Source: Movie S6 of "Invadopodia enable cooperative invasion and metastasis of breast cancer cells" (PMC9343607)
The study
The authors mix two isogenic mouse breast cancer lines, 4T1 (metastatic in mice) and 67NR (forms primary tumours but does not metastasize), in 3D spheroids embedded in collagen I, and track how individual cells of each line move.

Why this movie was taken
It is the drug-treated recording of the 67NR cells, to be compared with a DMSO control. Spheroids were mixed at 1:50 4T1-mScarlet to 67NR-GFP and treated from day 0 with GM6001, a pan-inhibitor of matrix metalloproteinases (MMPs). Only 67NR-GFP cells are displayed (grey); 4T1-mScarlet cells are present but hidden. Both panels show the same spheroid: left, tracks of cells starting within 30 µm of the spheroid-collagen interface (edge); right, tracks starting deeper (core). Magenta circles and coloured lines appear to be the tracking overlay. Confocal, 10X objective. Clock in hh:mm, 00:00 to 44:00; frames are probably 10 min apart. The description gives a 100 µm scale bar, not visible in the frames checked.

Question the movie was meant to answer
With MMPs inhibited, how do 67NR cells that start at the edge or in the core move relative to the spheroid's centre and edge?

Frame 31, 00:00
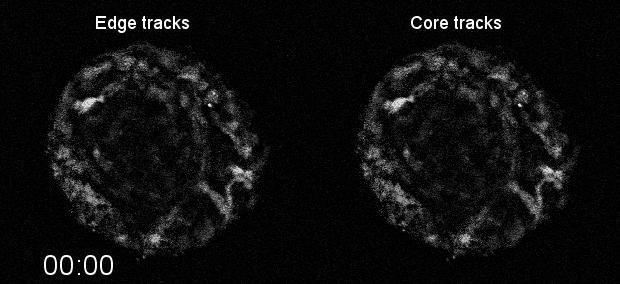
This spheroid is a packed ball of tumour cells inside collagen I. It was mixed at 1:50, so most cells should be the 67NR-GFP cells shown here, although the companion recording of the same ball shows 4T1 signal in a fair share of the rim. Each cell can move in two settings. Inside the ball it exchanges places with neighbours, using actomyosin forces and contacts that are probably N-cadherin based, since 67NR cells lack detectable E-cadherin [PMC11391819]. At the rim it meets a fibrous matrix. In other carcinoma models, MT1-MMP widens collagen pores that are too tight for the nucleus, and GM6001 slows invasion about twofold [PMC6015082]. GM6001, a hydroxamate that binds the catalytic zinc of MMPs, should block the cutting while leaving the motility machinery largely intact. The recording therefore asks which 67NR movements, outward to the edge, back inward or into the matrix, depend on proteolysis.

At the start the 67NR population is still confined: the spheroid is round, about 270 µm across, with a nearly continuous border, and no strand of cells clearly enters the collagen. GFP varies between cells, probably through uneven expression. Some bright cells or small groups are elongated, several of them along the rim. The core's weak signal probably reflects light loss with depth, because the 4T1 signal is weaker there too, so it is not evidence that 67NR cells are missing. No tracks exist yet, so motility cannot be judged.

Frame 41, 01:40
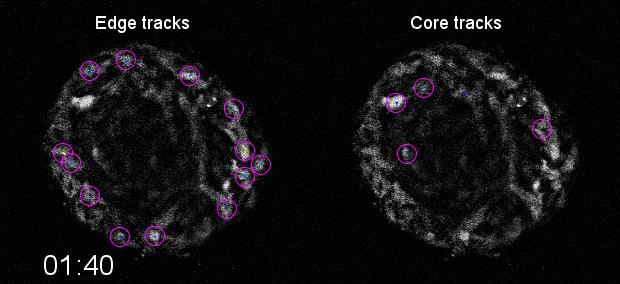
The 67NR cells are remodelling their shapes more than they are travelling. Most followed edge cells stay within about a cell width of where they started, and none has left for the collagen, so this spheroid remains confined under GM6001. Less than two hours is too short to credit the inhibitor, because cells newly placed in collagen may need hours to polarize and grip the matrix even without drug.

The cells themselves are active. Along one flank, the thin bridge linking two bright cells or groups narrows and condenses into a compact spot, and a bright inner cell loses its elongated tail and becomes more compact. Actomyosin contraction and turnover of cell-cell contacts probably drive both changes, and neither process needs MMPs directly, though cell parts slipping out of the optical plane could look similar.

Circles that appear late mark cells becoming trackable, not arriving, and one core track near the top stops being followed. The few short core tracks show no consistent outward or inward drift yet.

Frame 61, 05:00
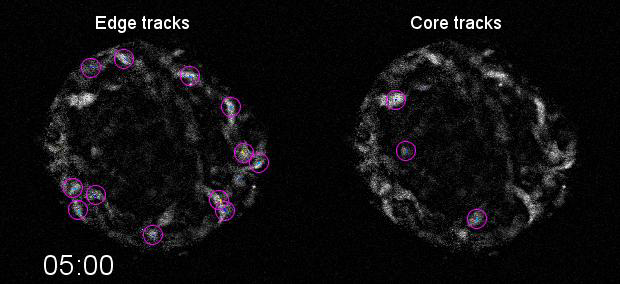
Five hours into the recording, the 67NR cells are still changing shape within a spheroid that neither spreads nor sends strands into the collagen. Tracked edge cells mostly shift by less than a cell width. One along the flank brightens and stretches parallel to the border from about 03:00, suggesting it is spreading along the spheroid-collagen interface, perhaps guided by curvature, neighbours or circumferential fibres. Elongated cells at the border show that being confined does not mean being inert. Blocked collagen cutting fits this picture, but so would slow early invasion or the weak invasiveness of 67NR; only the DMSO control can separate them.

Deeper in, the left core cell rounds up with little displacement, and a cell near the lower rim becomes more distinct without reaching it. The long internal strand fades, possibly by leaving the focal plane.

The condensed flank spot stays attached to the lower of its two bright partners as a short process until about 03:20, then shrinks into that cell by 03:40. This fits retraction of the former bridge, although a small blob reappearing nearby by 04:00 leaves drift through the optical plane possible.

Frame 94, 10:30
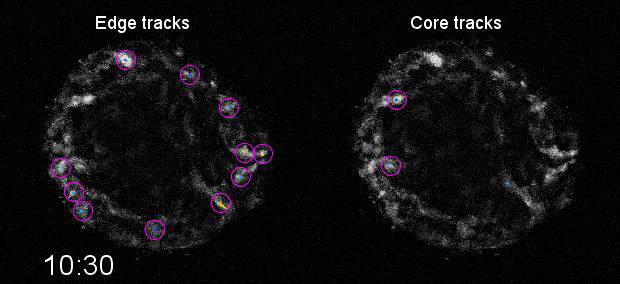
The 67NR cells keep reshaping, but at ten and a half hours they are still housed in an intact ball, with little net travel by the tracked rim cells and no strand entering the collagen. Their shape changes go both ways. The flank cell stretched along the interface shortens and is rounded by about 08:40, and the bright cell at the top rim also becomes compact. This suggests spreading is reversible, with adhesion and actomyosin tension shifting; rounding for mitosis is possible, but I see no clear daughters. The bright inner cell condenses, then looks two-lobed, which could be reshaping, division or two overlapping cells.

Further along the same flank, thin cells converge on the border and one tip shifts slightly outward, without clearly crossing into the matrix.

The core cells give no sign of sorting outward: the small inner cell fades in place, and the nearer-rim circle marks a different cell. The internal strand's partial return around 07:00, then renewed fading, supports my focal-plane explanation.

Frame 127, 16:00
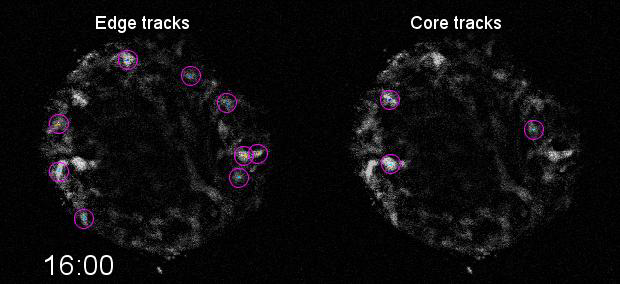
The 67NR cells extend and withdraw short processes at the border of an otherwise coherent ball, but these do not develop into invading strands. At the flank where thin cells converged on the border, the outer tip pulls back slightly by 16:00, so its earlier outward shift looks like a reversible protrusion rather than the start of invasion. If MMPs are blocked, such a process could grip collagen without widening a path; weak intrinsic invasiveness would look the same. A small bright body lies just outside the lower border at 16:00, possibly a protruding cell tip or shed fragment.

Movement is not purely outward: the bottom-rim cell followed from the start lies about 10 µm deeper when its track ends at 10:50. Elsewhere on the lower rim, a marker hops back and forth along one elongated, stationary cell before it is lost, which is a change of the tracked point rather than a step by the cell. The lower core cell on the other side condenses and brightens, keeping a short inward process, while the core cell above it shifts slightly toward the rim. The internal strand persists as a branched line, perhaps cells stretched end to end, whereas the strand along the lower rim breaks into patches, consistent with changing contacts or focal plane.

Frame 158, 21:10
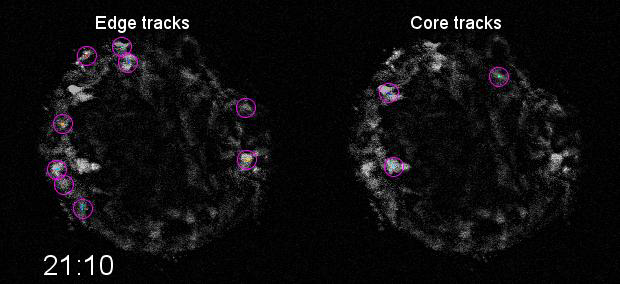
The 67NR cells keep rearranging along the rim and just beneath it, but at 21 hours they have sent no strand into the collagen. A lower-flank edge cell slides about half a cell width along the border, while one above it drifts slightly inward, so movement is still not mainly outward.

At the top rim, a bright elongated body appears outside the tracked cell from about 17:40 and stays beside it. It could be a protrusion, a daughter or a neighbour entering the focal plane. The upper core cell brightens and extends pointed processes, probably by actin-driven protrusion, with only a slight outward shift. In the core cell below it, the inward process becomes a separate-looking lobe, then rejoins the cell.

Along the far upper flank, 67NR cells form thin lines around dark spaces. In the companion recording of this ball, about half of that dark area carries 4T1 signal, including one very bright 4T1 body, so many spaces are 4T1 cells that 67NR cells border. The rest is dark in both recordings and could be unlabelled gaps or dim cells.

The small bodies outside the lower border vanish by 20:20, so they are more likely fragments or transient tips than invading cells.

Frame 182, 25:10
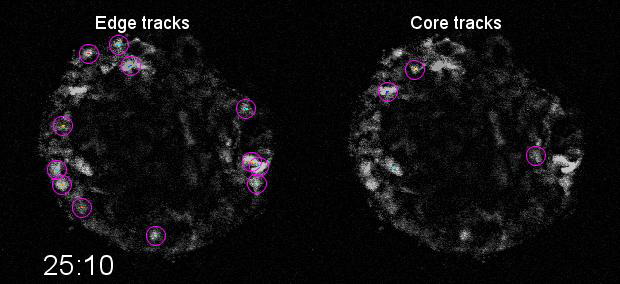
The 67NR cells are becoming more active at two places on the rim, but this activity stays within the spheroid border and still produces no invading strand. On the far flank, a small bright body beside the tracked rim cell enlarges from 21:50 into a curved, cell-sized shape by 24:30, while the tracked cell edges slightly outward. A neighbour spreading, or rising into the focal plane, could explain this; division is possible, but I see no clear mitotic sequence. Just inside, a core cell brightens and elongates without reaching the rim.

At the top, the inner cell steps inward and stretches sideways as its outer partner shifts slightly outward. Their widening gap favours two separate cells over the protrusion I offered earlier, and fits neighbours being pulled or pushed apart within the ball.

The upper core cell loses its pointed processes, and the lower one retracts its inward process, dims, then lengthens again. Under GM6001, shape turnover therefore continues with little net travel; the inhibitor's contribution still needs the DMSO control.

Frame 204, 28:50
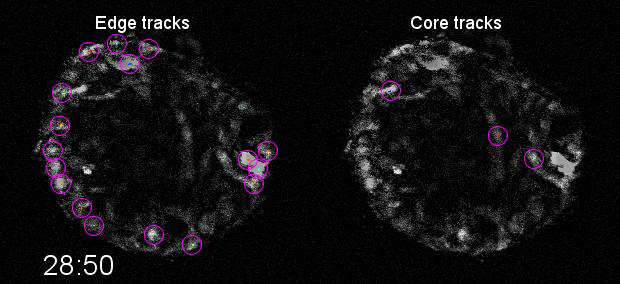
The 67NR cells are reshaping more strongly inside the ball than at its border, and after almost 29 hours the rim still holds without an invading strand. From about 27:00, a thin process runs inward from the upper core cell, then curves beneath the rim toward the top inner cell. It could be a long protrusion or a thin neighbour entering focus. Either way, elongation through the cell mass would not require collagen cutting.

The lower core cell, no longer tracked, shrinks from an elongated body to a small, intense spot at its inner end by 27:00 while the rest fades. Contraction, death with condensation, or tilting out of plane could each explain this.

On the far flank, the bright partners broaden and fill the gap between them, and elongated neighbours sharpen just inside, consistent with renewed contact. A small body outside the opposite border persists from 25:50 without extending outward, so it may be a tip or a fragment. Added circles, including one on the internal strand, show new tracking, not arrivals.

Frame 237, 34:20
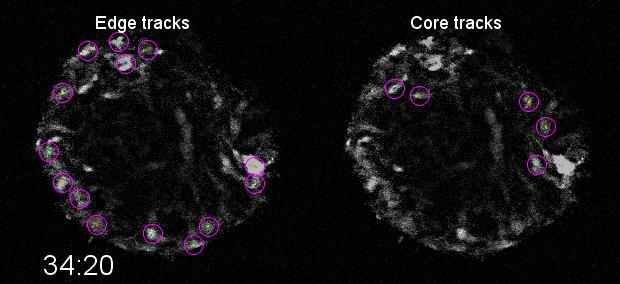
The 67NR cells are still exchanging contacts and shapes within an intact ball, with no strand in the collagen after 34 hours. On the far flank, the bright partners draw into one compact mass by 30:40. Tight contact or overlap probably leaves fewer separable tracks, so the lost circles need not mean lost cells. By 34:20 this mass has a pointed process directed inward along the flank, indicating protrusion within the cell mass rather than into the matrix.

At the top, the outer partner brightens and becomes irregularly branched, while the inner one becomes lobed; neither crosses the rim. The thin process beneath the upper core cell resolves into a short separate body from 32:30, now favouring a neighbour over a long protrusion, although a detached fragment is possible. The lower core spot stays condensed without re-extending, which fits a dying cell or remnant better than transient contraction.

The internal strand becomes more continuous while staying in place, consistent with realigned cells or a better focal plane. These core tracks show little outward sorting.

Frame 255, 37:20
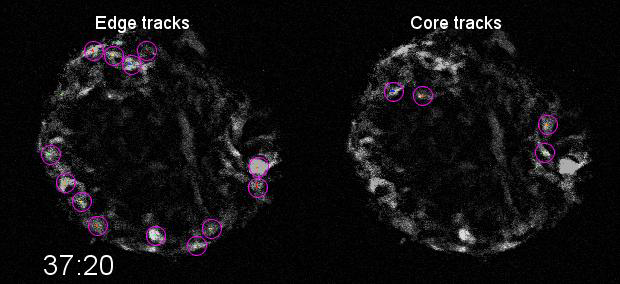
The 67NR cells are still regrouping at and just inside the rim, and after more than 37 hours no strand has entered the collagen. At the top, the inner cell flattens and lengthens sideways as its outer partner fades and loses its track, leaving an irregular band beneath the border. This fits contact-guided spreading within the ball, though overlap makes identities uncertain.

On the far flank, the process I described as protruding inward from the bright mass separates by 37:20 into a short elongated body, tracked from 36:30. A neighbouring cell that had been touching the mass now seems likelier than a protrusion, although a torn-off fragment is possible.

The condensed lower core spot fades away by about 36:20, consistent with a dying remnant or loss from the plane. Near the top, a dim elongated body sharpens at the outer border from 35:50. It could be a cell beginning to emerge or one entering focus; without visible outward travel, it is not yet evidence of MMP-independent invasion.

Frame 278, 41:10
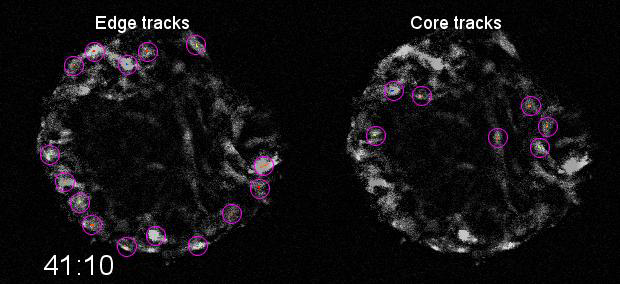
The 67NR cells are stretching and reconnecting inside the ball, and after 41 hours they have still sent no strand into the collagen. At the top, the rim cell and the inner cell become joined by a continuous bright bridge by 41:10, while the track between them is lost. Spreading of the middle cell against its neighbours could explain this, as could overlap. Just below, the upper core cell becomes more compact, whereas the short body beside it lengthens into a thin curved process from about 39:50. This favours a living neighbour over the detached fragment I considered.

On the far flank, the bright mass lengthens toward the border from about 39:20 and its tracked centre shifts slightly outward, while the short body that separated from it drifts slightly inward. Opposite movements support two distinct cells.

The elongated body at the upper border is tracked from 37:30 but does not move outward, which weakens the idea that it was emerging. A faint line beside the internal strand is probably another elongated cell entering focus.

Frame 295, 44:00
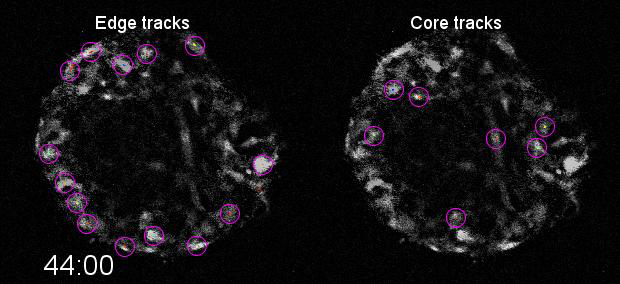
The 67NR cells end the recording as they spent it, changing shape and contacts inside an intact ball, with no strand in the collagen at 44 hours. On the far flank, the bright mass that had lengthened toward the border rounds up by about 42:10 and stays compact, leaving small bright specks nearby. The outward extension was therefore reversible, probably through loss of adhesion and actomyosin contraction; mitotic rounding or early death is also possible. At the top, the bridge between rim and inner cells thins and breaks into separate bodies, so that contact or overlap was temporary.

Beside the internal strand, the faint elongated cell becomes a brighter wedge at its upper end, through shortening or focus. Most tracks share a sideways shift of about 2 µm, probably spheroid drift rather than sorting.

Under GM6001, 67NR cells thus stay motile in shape but travel little, about 5 µm in ten hours for a typical track. In the companion DMSO spheroid they travel roughly twice as far, yet send out no long strand either. Slower movement is therefore consistent with an MMP requirement, whereas the absence of strands may simply reflect weak 67NR invasiveness.

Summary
The 67NR cells live in a packed spheroid where cell contacts, actomyosin tension and a collagen boundary constrain movement; GM6001 should block MMP cutting of that collagen but spare the motility machinery. At 00:00 the ball is round and confined, about 270 µm across. By 10:30, rim cells have stretched and rounded with little net travel, and one bottom-rim cell has drifted about 10 µm inward. By 16:00 an outward flank tip has pulled back, and by 21:10 another cell has slid along the border. The ball expands slowly, to about 295 µm at 44:00, and the far flank bulges most, by about 25 µm against about 10 elsewhere, so "intact" means coherent, not unchanged. Bright flank cells gather into a compact mass by 30:40, lengthen toward the border near 39:20, then round up by 42:10. Deeper cells extend and retract processes, and one condenses by 27:00 and fades by 36:20. At 44:00 the cells are still changing shape, but no clear invading strand has entered the collagen.

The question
Under GM6001, 67NR cells mostly stay in the compartment where they start. Of 38 edge tracks lasting at least 3 h, the median net displacement is 6 µm, and 36 change their distance to the centre by no more than 10 µm, inward or outward. The largest outward change, about 21 µm over 44 h, is the far-flank cell, which was carried with the bulging border and ended no nearer to it. Of 17 such core tracks, one moves clearly outward, by about 15 µm, and ends some 33 µm from the border. The share of 67NR signal in the outer 30 µm stays between 0.54 and 0.59, so no sorting is evident. Core evidence is thinner because its centre is dim and tracks are few. In the companion DMSO spheroid, 67NR cells travel about twice as far in ten hours (11 to 13 against 5 µm), and two core tracks end at the edge, but no long 67NR strand appears there either. Slower movement thus fits MMP inhibition, whereas lack of strands may reflect weak 67NR invasiveness. This compares one spheroid each, with different brightness and track density.

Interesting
1. Around the far-flank bulge, 67NR cells border dark spaces (21:10 to 44:00). In the companion 4T1 recording of the same ball, roughly half of that dark area carries 4T1 signal, so hidden 4T1 cells occupy many of the spaces and could help push the border outward. The remainder is dark in both and may be fluid or dim cells. An extracellular dye with 3D imaging of both lines would test this.

2. An internal strand loses about half its brightness by 16:00, recovers by about 35:00 in roughly the same place, and is long at 44:00. It could be 67NR cells aligned along matrix or along a boundary between cell groups. I am moderately confident it persists, but not about its cause. Z-stacks with staining for fibronectin, laminin and N-cadherin would help, since 67NR cells lack detectable E-cadherin [PMC11391819]; brief myosin inhibition would test whether tension maintains it.

3. One lower core cell condenses, stays small and fixed in place, then disappears (27:00 to 36:20), possibly dying and being cleared by neighbours. Confidence is low, because leaving the focal plane could look the same. A live caspase-3 reporter with 3D tracking, in GM6001 and DMSO, would distinguish these and reveal any drug toxicity.

